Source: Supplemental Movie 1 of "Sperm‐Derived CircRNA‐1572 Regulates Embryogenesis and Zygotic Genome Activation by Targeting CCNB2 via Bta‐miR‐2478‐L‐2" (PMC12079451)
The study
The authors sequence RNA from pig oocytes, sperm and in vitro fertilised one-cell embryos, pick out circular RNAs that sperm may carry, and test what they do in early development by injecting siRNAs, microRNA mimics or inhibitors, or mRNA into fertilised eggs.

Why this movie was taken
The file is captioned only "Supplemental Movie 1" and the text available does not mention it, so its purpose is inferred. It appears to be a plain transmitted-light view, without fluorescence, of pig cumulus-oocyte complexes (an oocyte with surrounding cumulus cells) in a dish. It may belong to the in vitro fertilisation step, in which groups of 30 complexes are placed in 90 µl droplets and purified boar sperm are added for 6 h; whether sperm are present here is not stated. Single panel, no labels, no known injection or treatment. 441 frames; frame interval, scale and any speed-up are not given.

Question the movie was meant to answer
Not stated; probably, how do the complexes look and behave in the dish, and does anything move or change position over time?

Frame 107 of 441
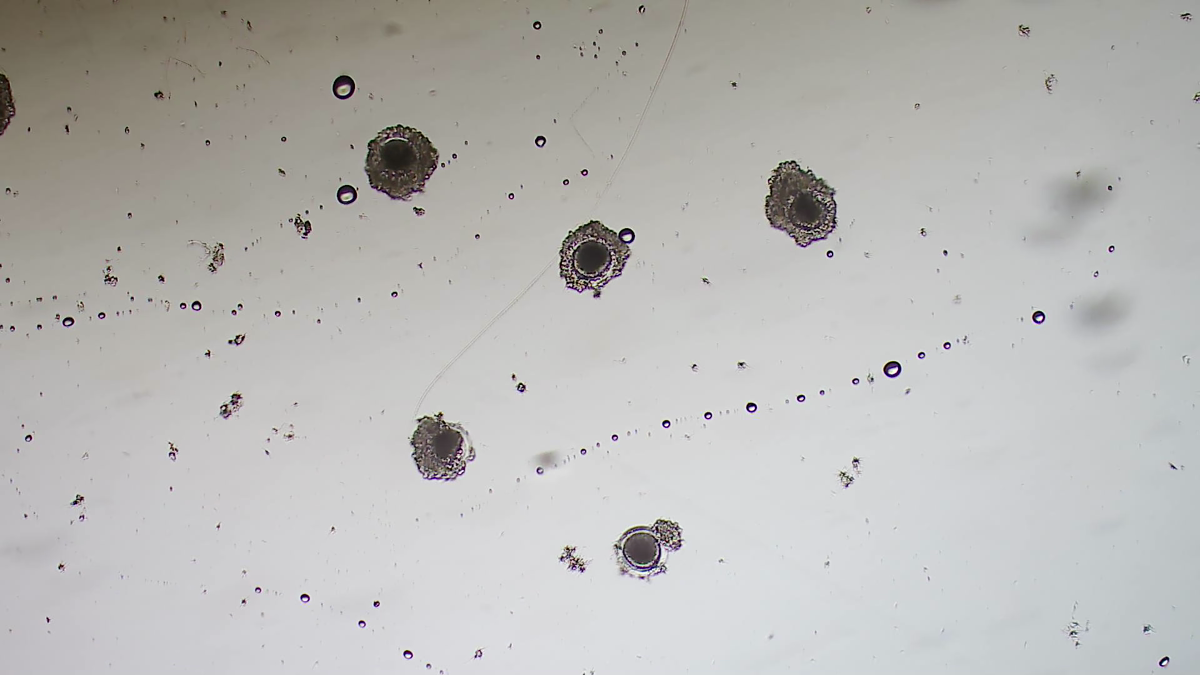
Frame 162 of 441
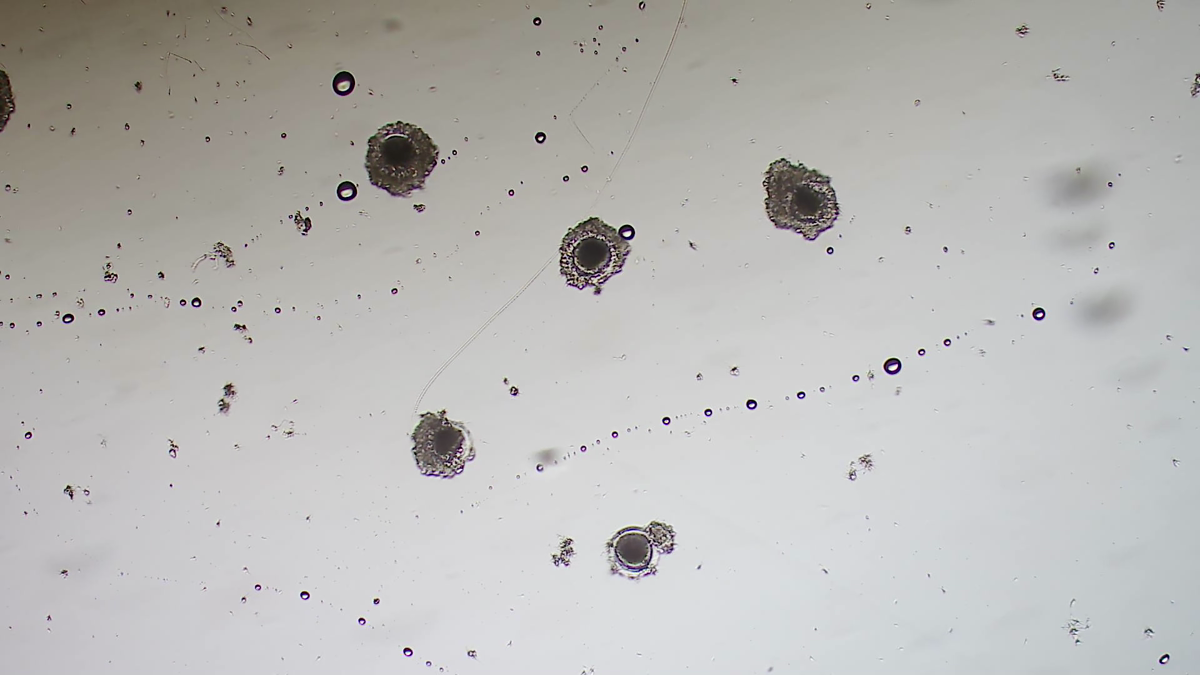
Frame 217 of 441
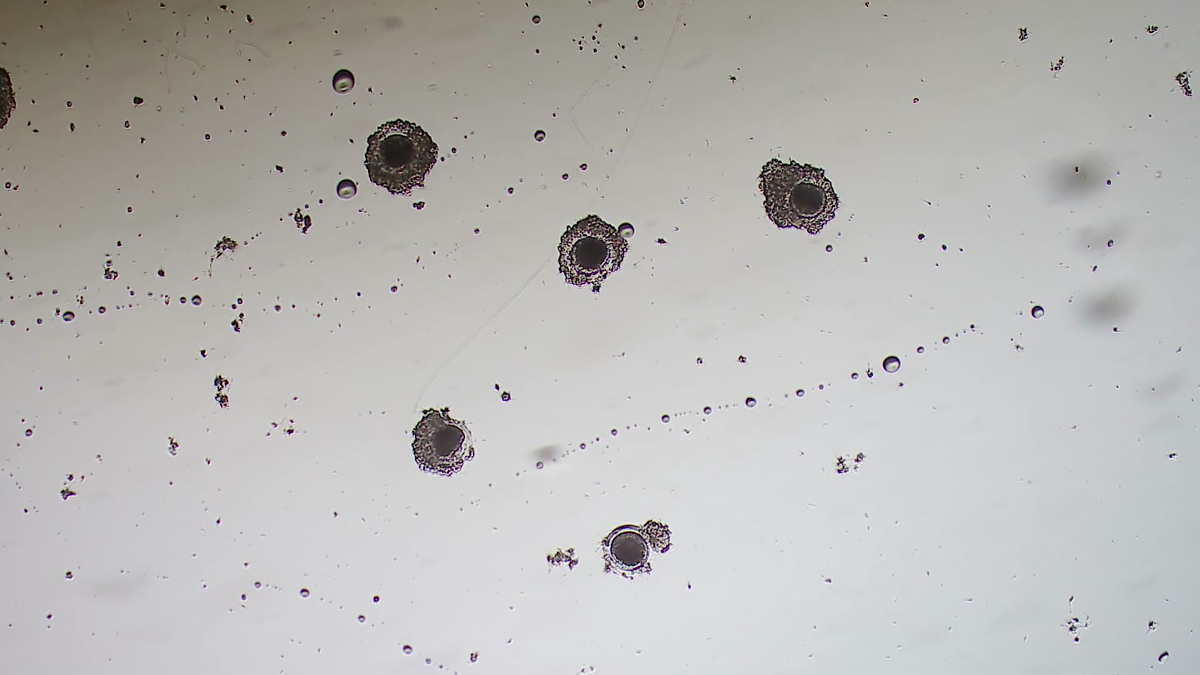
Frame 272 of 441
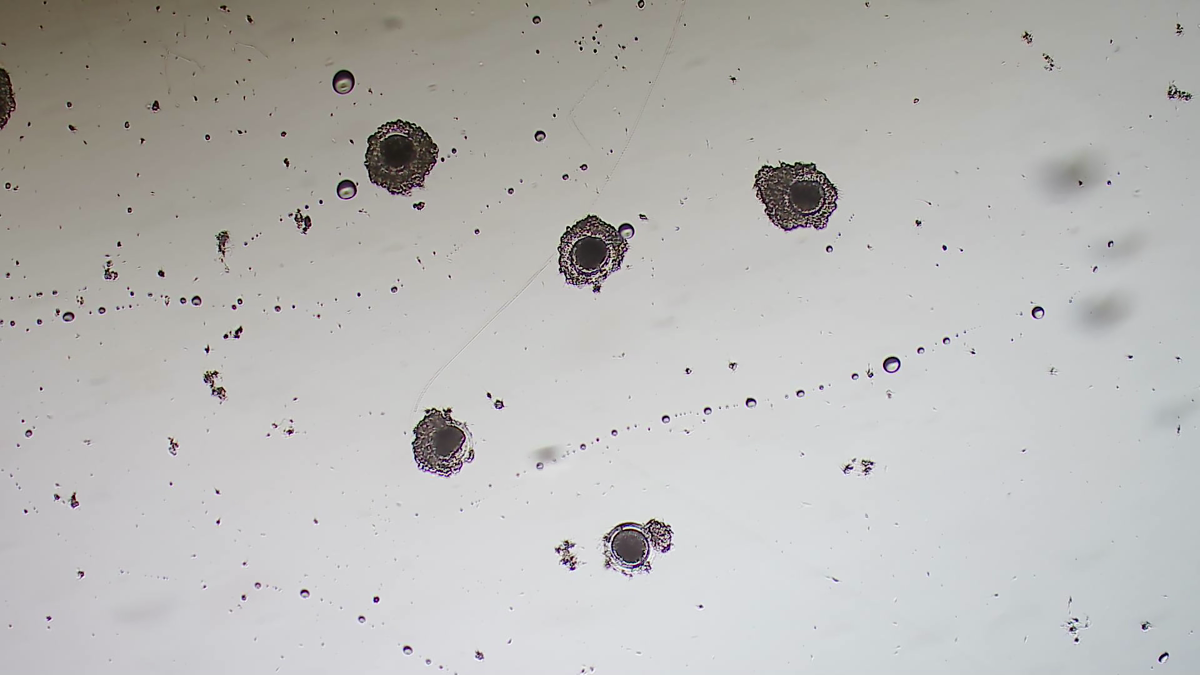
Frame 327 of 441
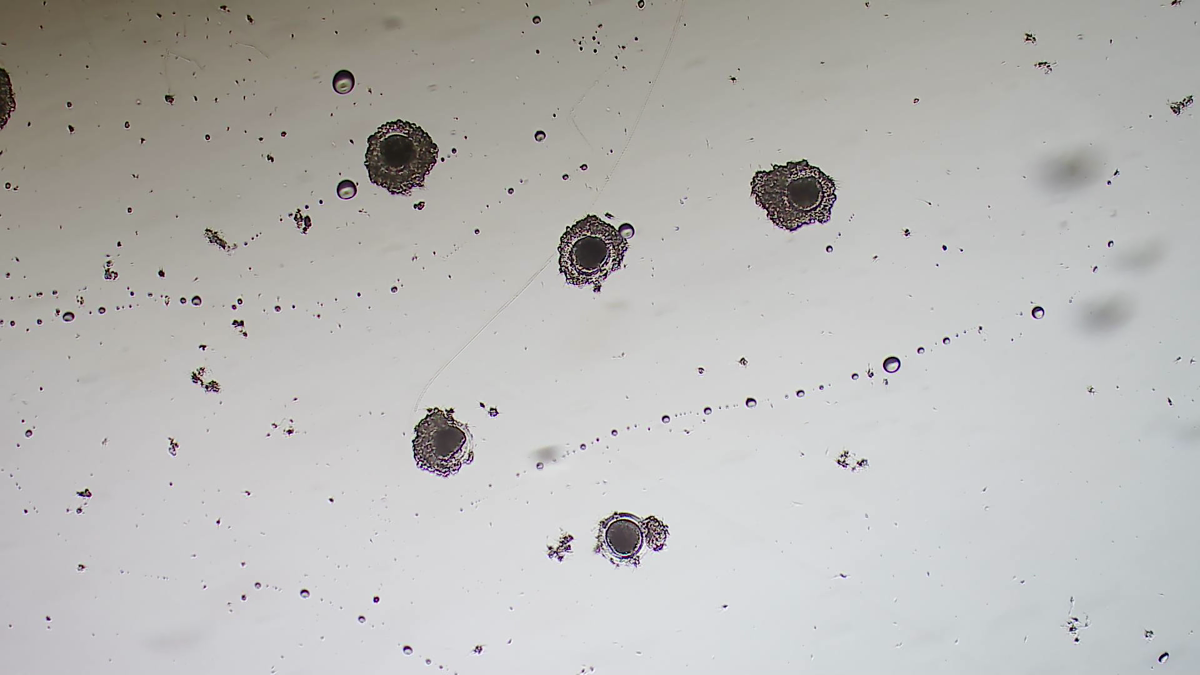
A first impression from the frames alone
The denuded oocyte may be turned like a gear by its counterclockwise neighbours. The oocyte turns clockwise mostly late in the movie, as its gap to the left clump narrows. The left clump spins counterclockwise, so its side facing the oocyte should push fluid upward. That would turn the oocyte clockwise and carry it up the field, and the oocyte does drift up and left. The counterclockwise pair on the right would, more weakly, also favour clockwise turning. The notes credited uneven sperm on the oocyte itself. Fluid coupling between rotors is a separate explanation for the opposite sense, and it predicts that the turning rate depends on the gap. If correct, sperm clumps can move an egg without binding it.

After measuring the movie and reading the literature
Do spinning sperm clumps turn an egg?
In one movie a nearly bare pig egg slowly turns clockwise beside a sperm clump spinning the other way, but its turning speed does not follow the distance to the clump and two of the four other egg complexes turn with no fast spinner close by, so sperm stuck to the egg are the likelier, though untested, cause.

What cannot be tested comes first. The clump cannot be removed, the flow cannot be mapped properly, and beating of sperm attached to the egg could not be resolved. The cause of the turning is therefore inferred, from one movie with one oocyte beside one clump.

The motions are real. After correction for a hand-made stage move, the nearly bare oocyte turns about 51 degrees clockwise, mostly after frame 241, agreed by its rim pattern and by the bearing of its cumulus lobe. The method recovers imposed rotations and reads under 1 degree on a static complex. The left clump spins counterclockwise at 2.1 degrees per frame and the right pair at 3.0, both steadily. The oocyte and left clump approach from 90 to 51 pixels.

The gear idea predicts that turning follows distance. Over the whole movie both do trend together, but circular shifting gives p = 0.22, and where distance is flat, at frames 241-346, turning still varies sixfold. The oocyte stops altogether at about 67 pixels although it had turned when farther away, and at its closest it turns no faster than at 64 pixels. The idea also predicts steady upward drift; for the first 70 frames the oocyte moves down. A far-field estimate gives roughly a tenth of the peak turning. In its favour, the sense is right, the late drift is upward, and the one speck just above the clump moves as predicted; other specks do not.

The other complexes serve as controls. Of four, two turn: 96 degrees counterclockwise and 41 degrees clockwise. The first has no sizeable clump nearby; the second has only a small, slowly turning cluster, and slowed over most of that cluster's approach. A fast-spinning neighbour is thus not needed for turning in either sense in this dish.

The best explanation is the known fertilization dance, in which attached sperm turn the egg. In mouse, 32 of 38 eggs turned counterclockwise, leaving a minority. Hair-like projections are visible on this oocyte's rim, and its turning and drift stall together. Evidence against a simple version: its drift direction is not fixed in its own frame, so the active sperm must change or background drift must add, and two of five complexes do not turn. Two others also drift left and up, so some shared drift is possible.

The source paper does not discuss the motion in the passages read, and the four figures opened do not show it. A small push from the clump is not excluded, but nothing here requires it.

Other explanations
1. Gear-like fluid coupling from the left clump as main drive: about 8%. For: right sign; late upward drift; one speck 64 px above the clump moves left at 0.20 px/frame, the predicted direction. Against: no rate-gap relation at constant gap, a stall at 66 px with the clump still spinning, early downward drift. A free-space rotlet of 18-22 px radius gives 0.02-0.04 deg/frame at 66 px against 0.29 measured; this is a far-field estimate, inexact near contact, and a floor or torque-free swimmers would be expected to weaken it (inference). A speck at 149 px to the lower right moves slightly against the predicted sense.
2. A small gear part added to attached sperm: about 10%. Turning waxes and wanes with a period near one clump turn (171 frames): adding clump phase to a time trend lifts R2 from 0.38 to 0.69. But periods of 140-220 frames fit as well (0.70-0.78) with only about 2 cycles.
3. Background drift plus some other turning cause: about 9%. For: several specks, COC2 (about 7 px) and COC3 (about 11 px) also drift left and up. Against: other specks move right or down, COC1 and COC4 stay put, and uniform drift does not rotate an egg. Drift may well add to the oocyte's translation.
4. Stage or tracking artefact: under 3% (COC1 under 1 deg; stuck bubble within 3 deg).
5. Right-hand pair as driver: negligible at 220-255 px.

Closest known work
PMC5335560 (opened in passages): mouse eggs are rotated by zona-bound sperm, 32 of 38 counterclockwise; floating eggs under oil reverses the sense; explained by flagellar chirality and the dish floor. Same: eggs turning in a dish with sperm, minority clockwise. Differs: mouse, cumulus removed, sperm seen to bind; here pig, partly cumulus-covered, free sperm clumps nearby, binding not resolved. Left as new: only that it is pig and that a spinning clump happens to lie beside the egg; no neighbour effect is shown.
PMC7463926 (search result only): bovine sperm head-to-head agglutination; like the clumps, no egg turning in the opening shown.
PMC10336088 (search result only): hydrodynamic coupling of driven artificial micro-rotors.
No paper on a free sperm clump turning an egg was found in the searches.

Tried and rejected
Threshold-based oocyte centring jumped with focus; replaced by edge-ring centring. Template tracking failed for the clumps and bubble chain; second moments used instead. Rim flicker did not separate turning from static complexes. Body-fixed drift, which attached sperm would predict if constant, failed. Specks as flow tracers were few and possibly motile. Phase-locking to the clump's turn could not be told from neighbouring periods.

